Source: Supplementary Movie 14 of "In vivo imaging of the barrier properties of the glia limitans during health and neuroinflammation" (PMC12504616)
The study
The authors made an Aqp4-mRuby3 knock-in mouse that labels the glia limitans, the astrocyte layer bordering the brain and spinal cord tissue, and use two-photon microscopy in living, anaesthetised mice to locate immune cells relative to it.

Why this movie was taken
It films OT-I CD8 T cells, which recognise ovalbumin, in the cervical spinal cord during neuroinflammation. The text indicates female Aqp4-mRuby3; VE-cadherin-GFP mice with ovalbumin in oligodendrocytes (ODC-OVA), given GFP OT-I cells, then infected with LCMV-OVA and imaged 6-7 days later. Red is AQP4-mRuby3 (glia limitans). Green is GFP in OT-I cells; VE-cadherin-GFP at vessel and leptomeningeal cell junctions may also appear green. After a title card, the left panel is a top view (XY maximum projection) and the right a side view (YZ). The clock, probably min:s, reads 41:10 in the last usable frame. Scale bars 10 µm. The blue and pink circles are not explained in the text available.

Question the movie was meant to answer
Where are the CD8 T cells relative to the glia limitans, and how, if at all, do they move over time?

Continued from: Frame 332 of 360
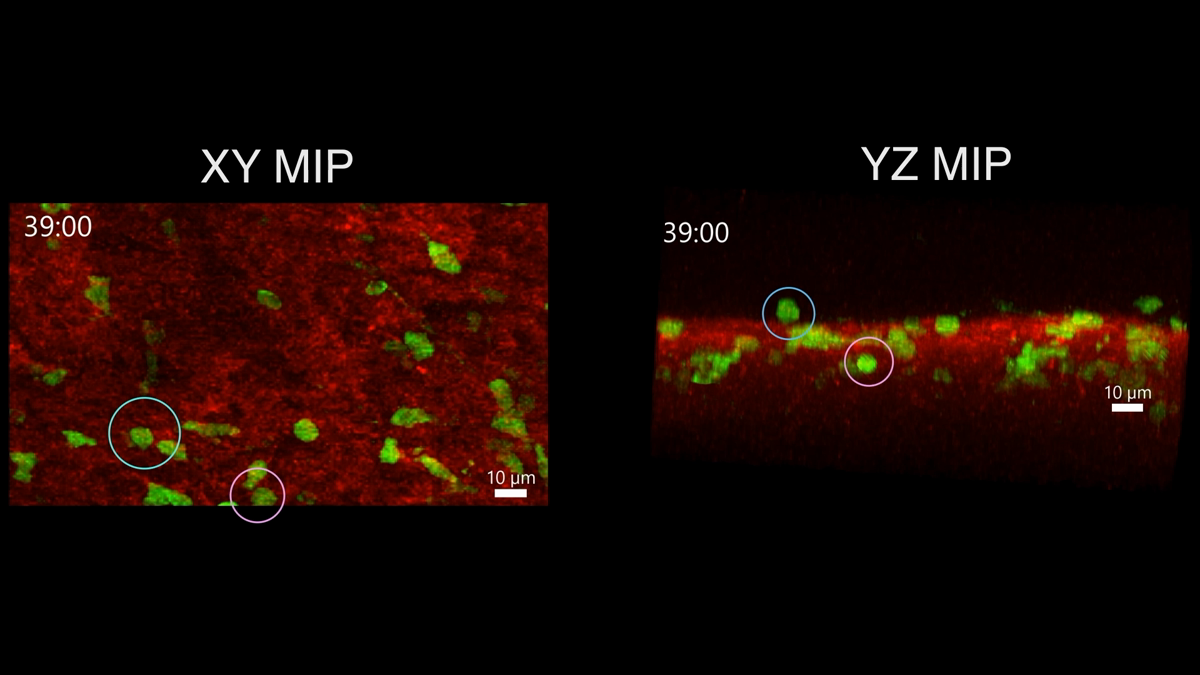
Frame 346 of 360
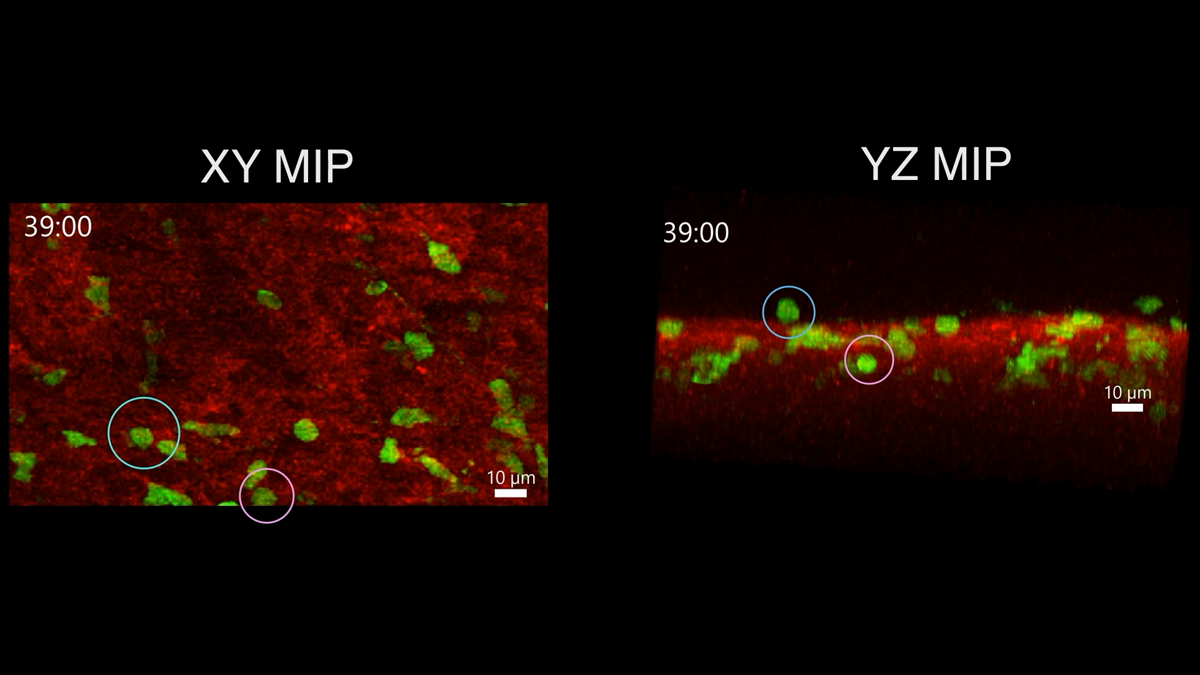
The OT-I cells and the glia limitans do not change over this interval: the clock holds at 39:00 and the same tissue image is repeated, so the stillness is a pause in playback and not T-cell arrest. The small shifts of the circles relative to the cells are re-marking, not migration.

The held view helps with the deeper circled sites. The ringed cell in the top view is a rounded body with a separate elongated cell beside it, which supports adjoining cells as the source of some earlier lobed shapes from above. It still lies about 12 µm along the shared axis from the deep cell ringed in side view; that one lines up better with a bright body cut off by the edge of the top view. The deep cell's position beneath the AQP4-mRuby3 band therefore rests on the side view alone, where it is a compact, separate profile, and shape changes in the top-view ring should not be credited to it.

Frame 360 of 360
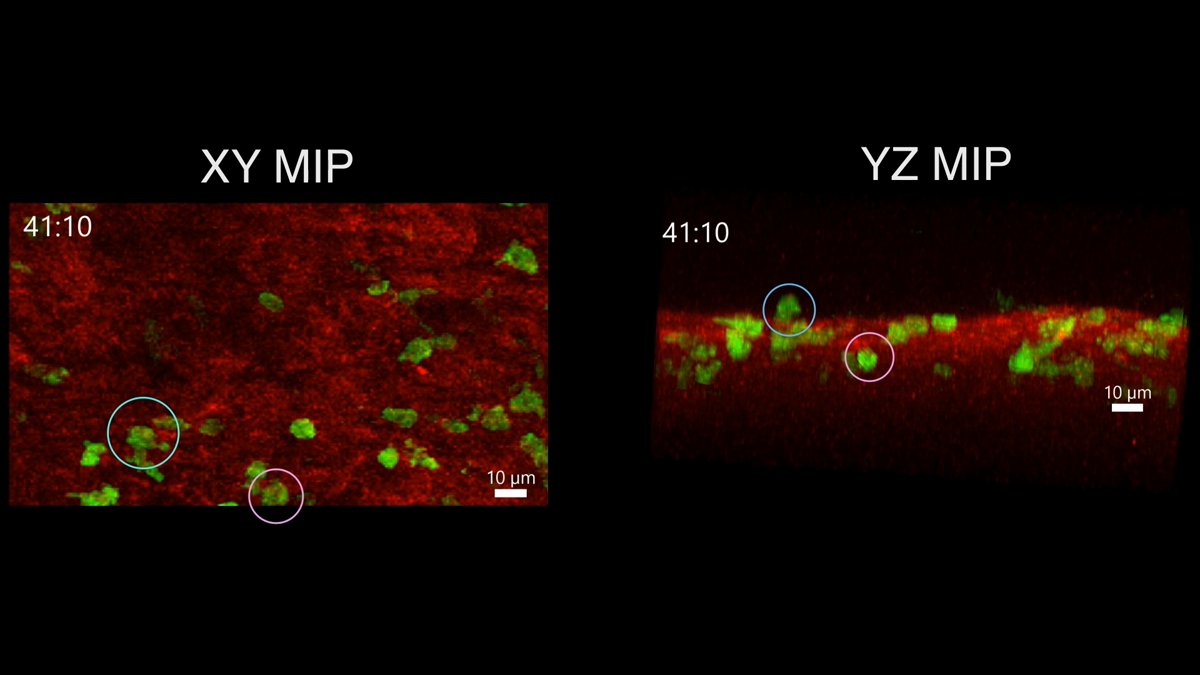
The OT-I cells end the recording still split across a continuous AQP4-mRuby3 band, with crawling cells around a few that hold their places. Between 39:00 and 41:10 the outer circled cell changes from compact to peaked but stays on the meningeal face. From above, its site becomes a lobed cluster with branches. Dim GFP lies beneath it in the band, so the branches could be its own processes or overlapping neighbours, and entry is not shown. The deeper cell keeps its depth.

Farther along, the irregular outer cell is gone and GFP lies in the band below its former site. It could have slipped inward, but crawling away or detaching fits equally well. Inside the cord, the many-lobed cluster becomes a bright compact body with an oblique arm, while its core has stayed in one place; a settled cell with passing contacts would look like this.

Over 41 minutes, cells on both sides change places, yet no single cell can be followed across. This does not make crossing rare: most cells cannot be matched between steps, and overlap hides cells inside the band. In a companion recording with the same time step (Supplementary Movie 15), a ringed OT-I cell passes from the outer face to beneath the band in roughly 10 minutes. A similar cell here could be traced only if it stood apart from its neighbours.

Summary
Astrocyte endfeet, marked by AQP4-mRuby3, form the border between the meninges and the spinal cord tissue. OT-I CD8 T cells occupy both sides of it from the first tissue frames (0:00-2:10). Most lie within the band or beneath it, reaching about 25 µm below its outer face, with a few on the meningeal side, so many probably entered before filming. Through 41:10 two populations behave differently. Most cells reshape and redistribute between two-minute steps, as expected of crawling T cells: meningeal cells turn over, for example around 8:40-10:50 and 32:30-36:50, while parenchymal clusters form and disperse. A minority stay put while remodelling, including the circled outer cell (about 3 µm net shift), the deeper one in side view, another deep cell and, from about 15:10, a cell at the band's outer edge. The two rings marking a deeper cell probably mark neighbours about 12 µm apart, not one cell. Shared rises and falls of the band and cells are drift, and the whole field dims from 23:50. The band looks continuous, though small gaps would not be resolved. Ovalbumin in oligodendrocytes may hold some cells inside, but antigen recognition was not imaged.

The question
The movie answers this partly. Location is fairly clear: OT-I cells lie on both sides of the glia limitans, mostly within or just beneath it. Frames 121, 212, 287 and 360 show this in side view, with the outer circled cell above the band and the deeper one below. Cells within the band are harder to place, because projection stacks cells and blurs a curved surface. Movement is mixed: many cells move along either side, while several, including the circled ones, barely move and stay on their own sides. As a comparison, the ringed cell filmed during immune surveillance (Supplementary Movie 13) travels about 50 µm in 4.5 min. No crossing can be followed here, but most cells cannot be matched between steps; a companion movie under neuroinflammation (Supplementary Movie 15) shows one taking roughly 10 min. The side view at frame 180 is unusable.

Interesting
1. Some cells hold position for up to 41 minutes while reshaping, beside neighbours that leave, and they do so outside the band, at its edge and beneath it. Local adhesion or antigen contact could anchor them; oligodendrocyte antigen explains the outer ones less easily. I am fairly sure of the persistence, but not of the cause or of unbroken identity. Faster imaging with a calcium or NFAT reporter, mice lacking ovalbumin, and integrin or MHC class I blockade would test this.

2. Parenchymal cells gather in a shallow layer under the endfeet. Antigen, chemokines or antigen-presenting cells there might retain them, or signal may be lost with depth. I am moderately sure of the pattern. Cleared tissue or sections, stained for T cells, chemokines and myeloid cells, would show whether deeper cells exist.

3. The share of GFP outside the band rises and falls, roughly 2-10% of the side-view signal, high at 2:10 and again at 32:30-36:50, low around 19:30-26:00, with no steady trend. Outer cells may patrol, detach into cerebrospinal fluid or enter the cord. My confidence is low, because drift, dimming and small numbers matter. Photoconverting outer cells and tracking them at 10-20 s intervals would separate these fates.

